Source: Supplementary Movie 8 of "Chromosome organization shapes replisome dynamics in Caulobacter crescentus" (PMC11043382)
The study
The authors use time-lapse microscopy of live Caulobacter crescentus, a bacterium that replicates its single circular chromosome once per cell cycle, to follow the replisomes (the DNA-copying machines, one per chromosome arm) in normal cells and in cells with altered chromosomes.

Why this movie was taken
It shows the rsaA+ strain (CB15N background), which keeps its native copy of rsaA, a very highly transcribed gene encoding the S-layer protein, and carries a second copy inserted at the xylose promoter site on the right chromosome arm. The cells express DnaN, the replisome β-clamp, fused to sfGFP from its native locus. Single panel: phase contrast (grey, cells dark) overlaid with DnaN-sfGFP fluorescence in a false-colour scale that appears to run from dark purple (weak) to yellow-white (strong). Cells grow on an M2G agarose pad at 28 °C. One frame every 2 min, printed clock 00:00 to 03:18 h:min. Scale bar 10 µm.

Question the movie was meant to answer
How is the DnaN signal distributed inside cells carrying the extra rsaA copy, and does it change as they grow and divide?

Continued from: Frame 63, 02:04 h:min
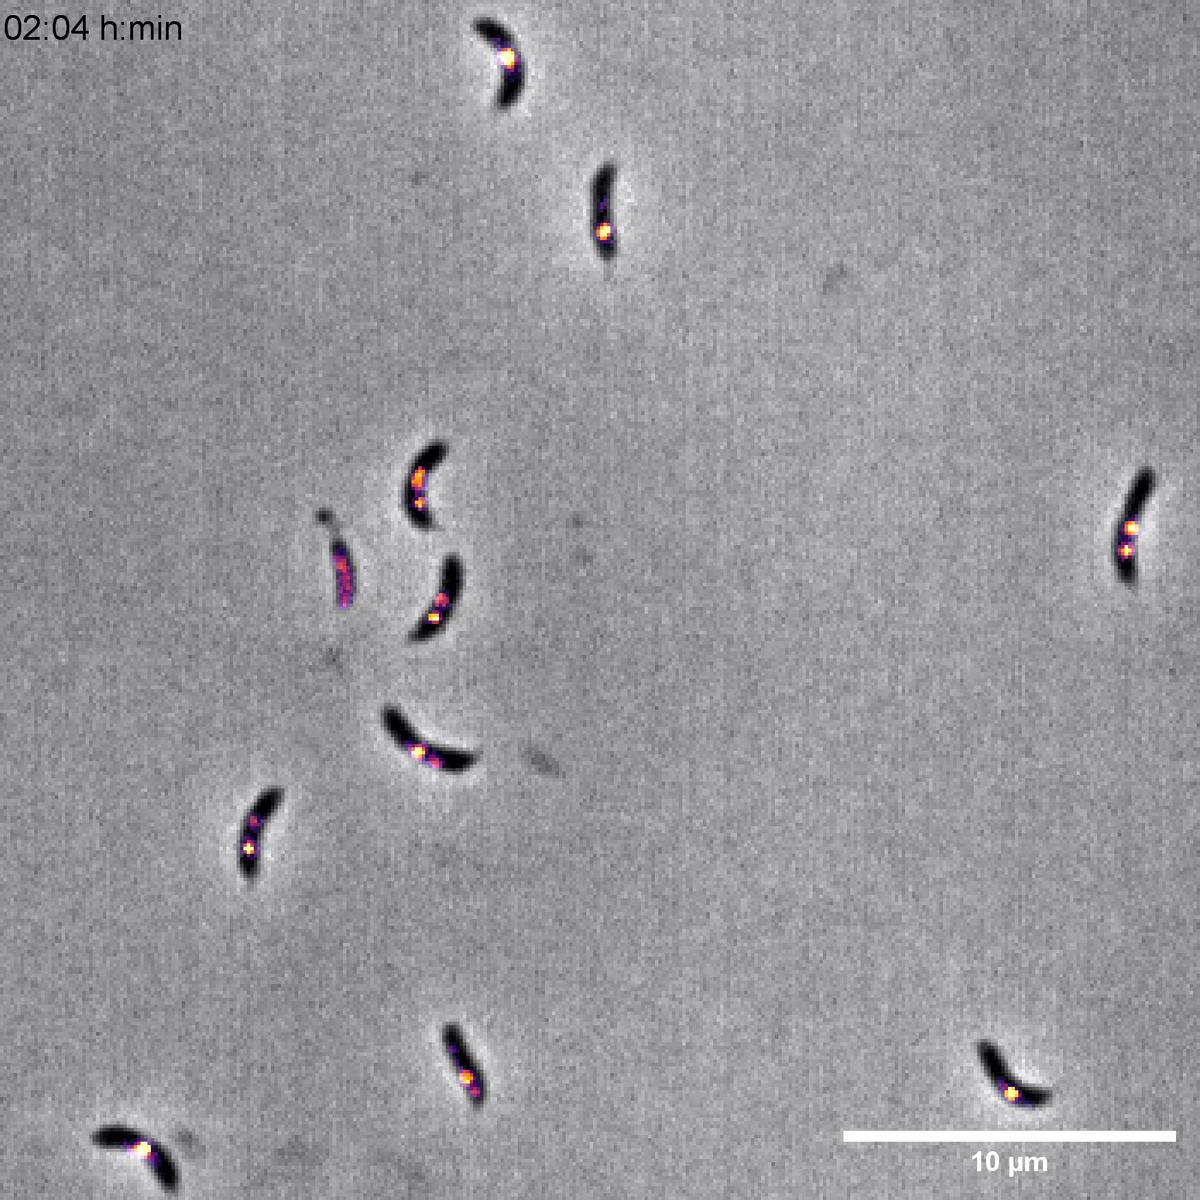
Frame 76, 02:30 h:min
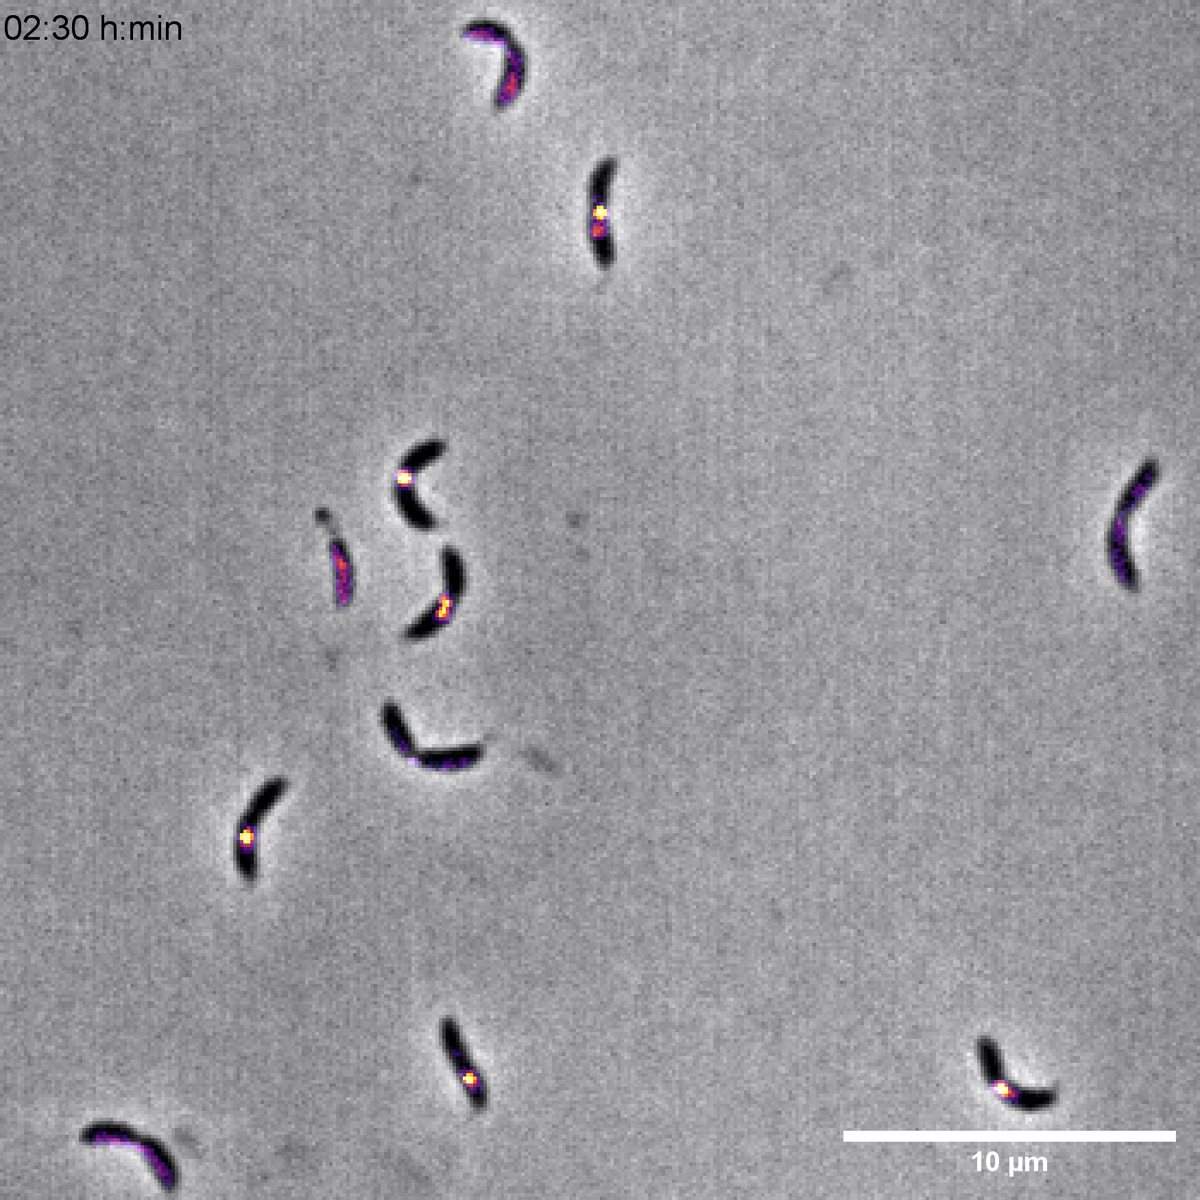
Replication has now finished in four cells, the three earliest starters and one that began around 00:52. Each lost its focus between one frame and the next, within about 2 min, at 02:08, 02:10, 02:20 and 02:22, while dim DnaN spread through both halves of the body. That fits forks meeting at the terminus and clamp being unloaded almost at once. Counted from the first focus, S phase lasted about 90–116 min in these cells. None has rebuilt a focus, which argues against collapse and restart.

One finisher was already sharply bent and pinched at midcell by 02:14–02:18, yet at 02:20 its released clamp reached both halves. Envelope division had therefore begun before replication ended, but the cytoplasm was probably still open to the clamp then; whether it is sealed now cannot be seen.

Two finishers had well-separated foci at 02:04, and in both these merged by 02:16–02:18, one or two frames before dispersing, strengthening the view that split replisomes rejoin to terminate. Another cell, still replicating, held a pair for about half an hour and has shown one spot since 02:28; a third keeps two foci about 0.6–0.7 µm apart. A delayed right-arm fork would fit, but neither arm nor rsaA is marked. The non-growing cell remains diffuse.

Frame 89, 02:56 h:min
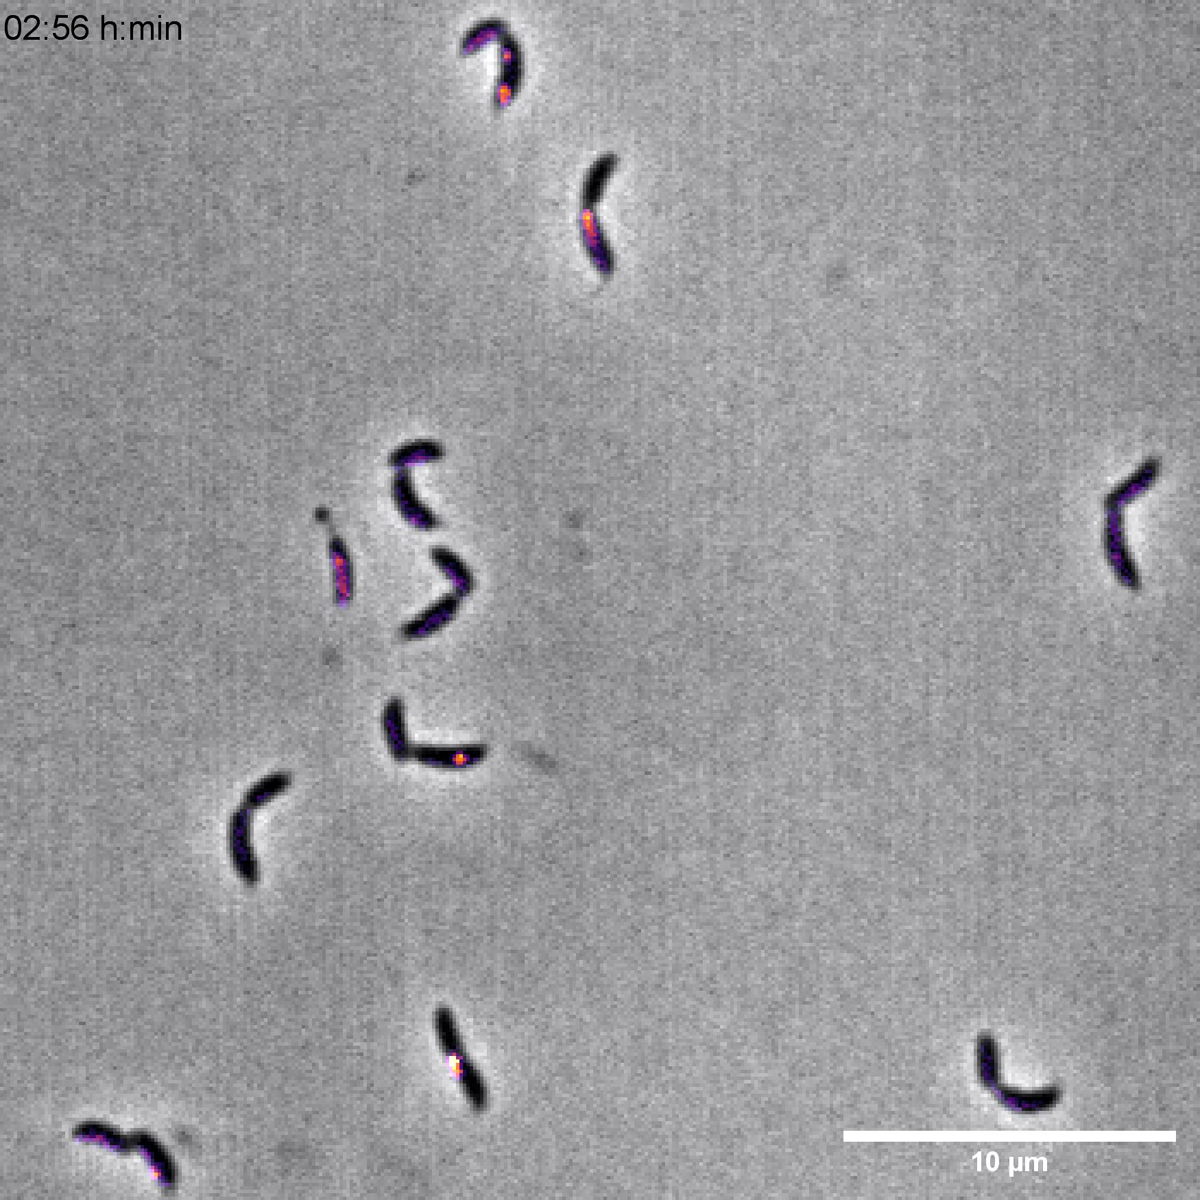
Most cells have finished replication, and three early finishers have begun a second round, each in only one future daughter. Since 02:30, four more cells have lost their foci (02:32–02:48), most of them from a single merged spot, consistent with termination. Most finishers are now sharply constricted or bent at the division site.

In the re-initiating cells, DnaN gathers toward the outer pole of one half at 02:36, 02:42 and 02:52. The second focus has flickered but already drifted a few tenths of a micrometre inward, as a young replisome does; the last weakened by 02:56. Their position away from midcell favours new initiation over restart of the old forks. These halves are probably the stalked daughters; elsewhere, CtrA cleared there permits prompt initiation while the swarmer sibling waits. In the first cell, clamp drained from one half into the new focus while the sibling half kept its diffuse clamp, suggesting that the cytoplasm is already sealed.

Another cell's paired foci, apart for about 40 min, merged by 02:50; at 02:56 its clamp is spreading through one half only, as if compartments sealed before release. One late starter still has a focus, now at its constriction. The non-growing cell remains diffuse.

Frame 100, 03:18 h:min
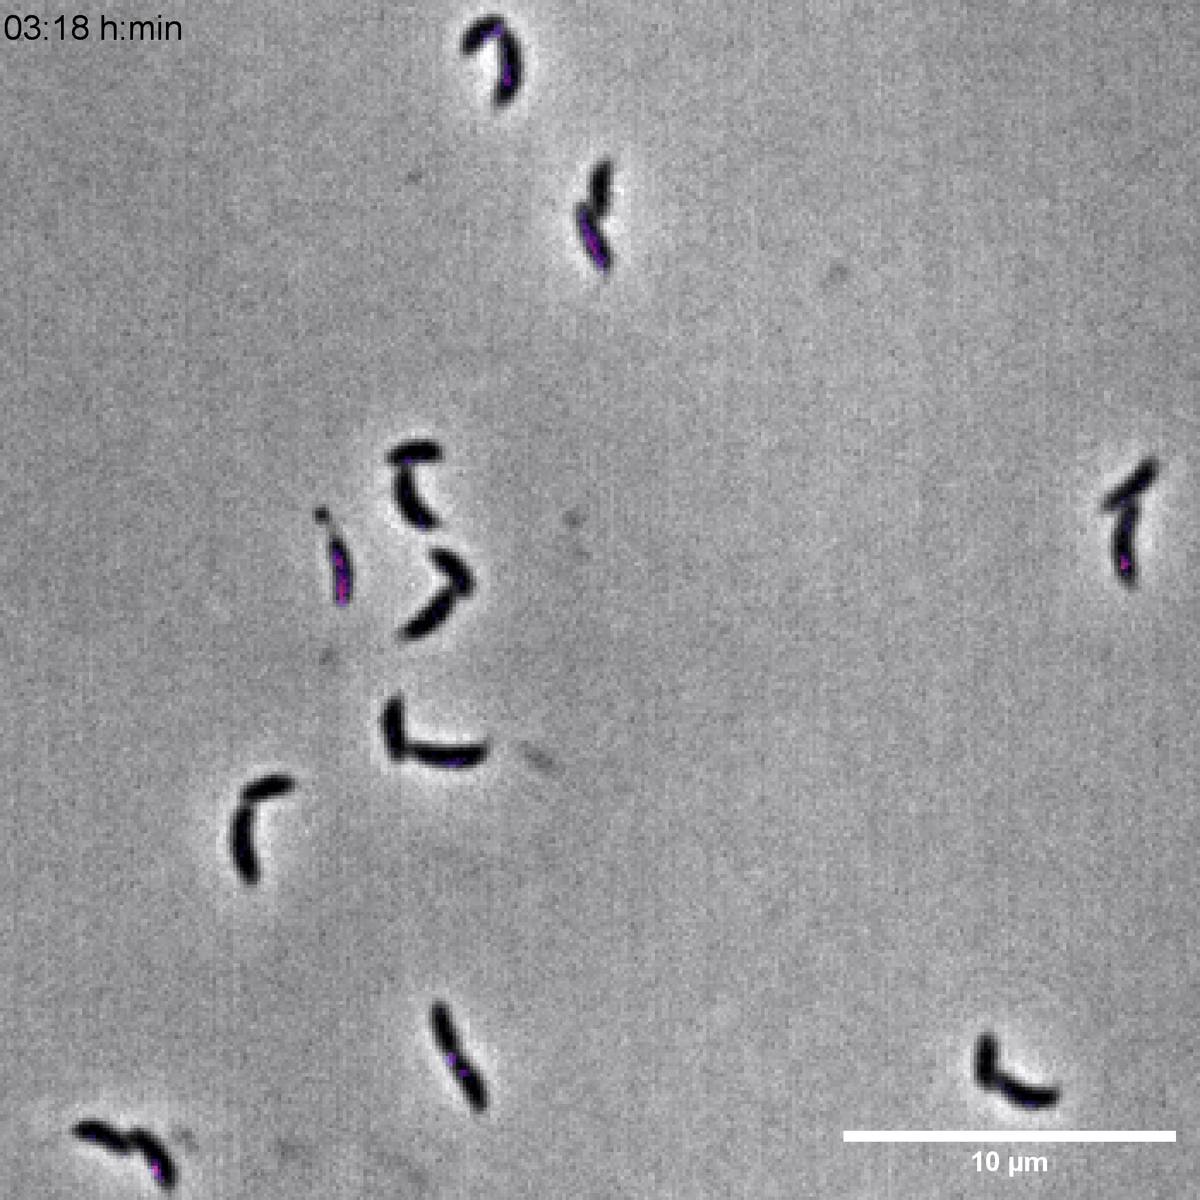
Daughters are separating, and two more larger halves, probably stalked daughters, have started a second round of replication while their siblings show no focus. The right-most pair had pivoted apart by 03:00, and DnaN gathered at the larger daughter's outer pole at 03:04–03:06. A polar focus also formed at 03:04 in another pair's larger half, then weakened into two faint spots and was gone by 03:14.

The earlier second rounds appear to progress. In the topmost pair the polar focus lasted from 02:36 to 03:14, nearly 40 min. In another pair it moved about half a micrometre inward, toward the middle of the larger daughter, repeating the pole-to-midcell journey of the first round. A third pair's focus was intermittent. At 03:14–03:18 these foci fade together, while DnaN in most cells drops close to the limit of detection; bleaching could explain that fading, so it cannot be read as failed initiation. Only the 03:04 focus that was lost early might be one.

In the pair with one-sided release, clamp has stayed in one half throughout, supporting cytoplasmic sealing first. The halves have visibly pivoted, and the nearly clamp-free sibling would probably need new DnaN synthesis.

The last first-round focus split across its constriction around 03:00–03:06, then faded to faint spots, perhaps terminating. Overall, DnaN splitting was transient and variable; this movie alone cannot assign it to rsaA.

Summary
Caulobacter copies its chromosome once per cycle, and DnaN reports each step: free clamp fills the cell, loaded clamp forms foci, and unloading at termination disperses it. At 00:00 all eleven cells held diffuse DnaN, consistent with swarmer cells not yet replicating. Ten then gathered it into a focus, the first two by 00:24 and the last at 01:38, usually within 2–4 min, faster than new synthesis would probably allow. The focus began at or near one pole in most cells but near midcell in two late starters. The foci drifted toward midcell as the cells lengthened. In most cells DnaN split into two foci that closed and reopened (clear pairs from 01:06, others up to 02:48) and merged before dispersing. From 02:08 the foci dispersed, each within about 2 min, as expected when forks meet at the terminus; S phase lasted about 86–116 min in the nine cells that clearly finished. Constriction deepened. From 02:36, new foci appeared near the outer pole of one half in five dividing cells, probably the stalked daughter. By 03:18 most daughters had pivoted apart or were deeply constricted. One cell never grew or formed a focus.

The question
Partly answered. The DnaN distribution changes clearly through the cycle: diffuse at 00:00, concentrated near one pole at 00:24–00:46, in single or paired foci moving to midcell at 01:12–02:30, then dispersed, with second-round polar foci in some halves. During S phase DnaN was not always one spot: two resolved foci, about 0.4–0.9 µm apart, were present in roughly a quarter of replicating frames. That fits replisomes on the two arms separating temporarily. The movie cannot show that the extra rsaA copy causes this, because neither arm nor rsaA is marked and one cell split within 20 min of initiating. In the study's companion movies the same measure gave roughly an eighth of frames with the normal single copy and about a third without rsaA, with wide spread between cells and different image brightness, so splitting does not require rsaA and these few cells do not settle its effect. In another bacterium, E. coli, sister forks are also resolved only part of the time, about 20% (PMC5293282). Photobleaching weakens late comparisons.

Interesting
1. After paired foci merged in one cell by 02:50, clamp spread through only one half and stayed there to 03:18. The cytoplasm may seal before clamp is released, leaving one daughter short of DnaN. Single-copy and rsaA-less cells in the companion movies do the same, so it is not an effect of the extra copy. Fairly sure. Photobleach one half with a diffusible cytoplasmic marker, and follow both daughters' next initiation.

2. Some foci weakened or scattered and returned during early S phase (00:36–00:42, 01:20–01:26, 01:44–01:58 and 01:46–01:50 in four cells). Loading may be unstable, or young forks may collapse and restart. Similar early scattering occurs in some companion-movie cells. Sure of the losses, unsure of the cause. Image a second replisome protein together with a marked origin, which should duplicate only if copying began.

3. First initiations spread over more than 70 min despite similar starting cells, and two of the late starters first gathered clamp near midcell. Clearance of CtrA or accumulation of the initiator DnaA may vary, or the cells may differ in age or recovery on the pad. Sure of the spread, unsure why. Track a CtrA reporter and a marked origin with DnaN in tightly synchronized rsaA+ and parental cells.

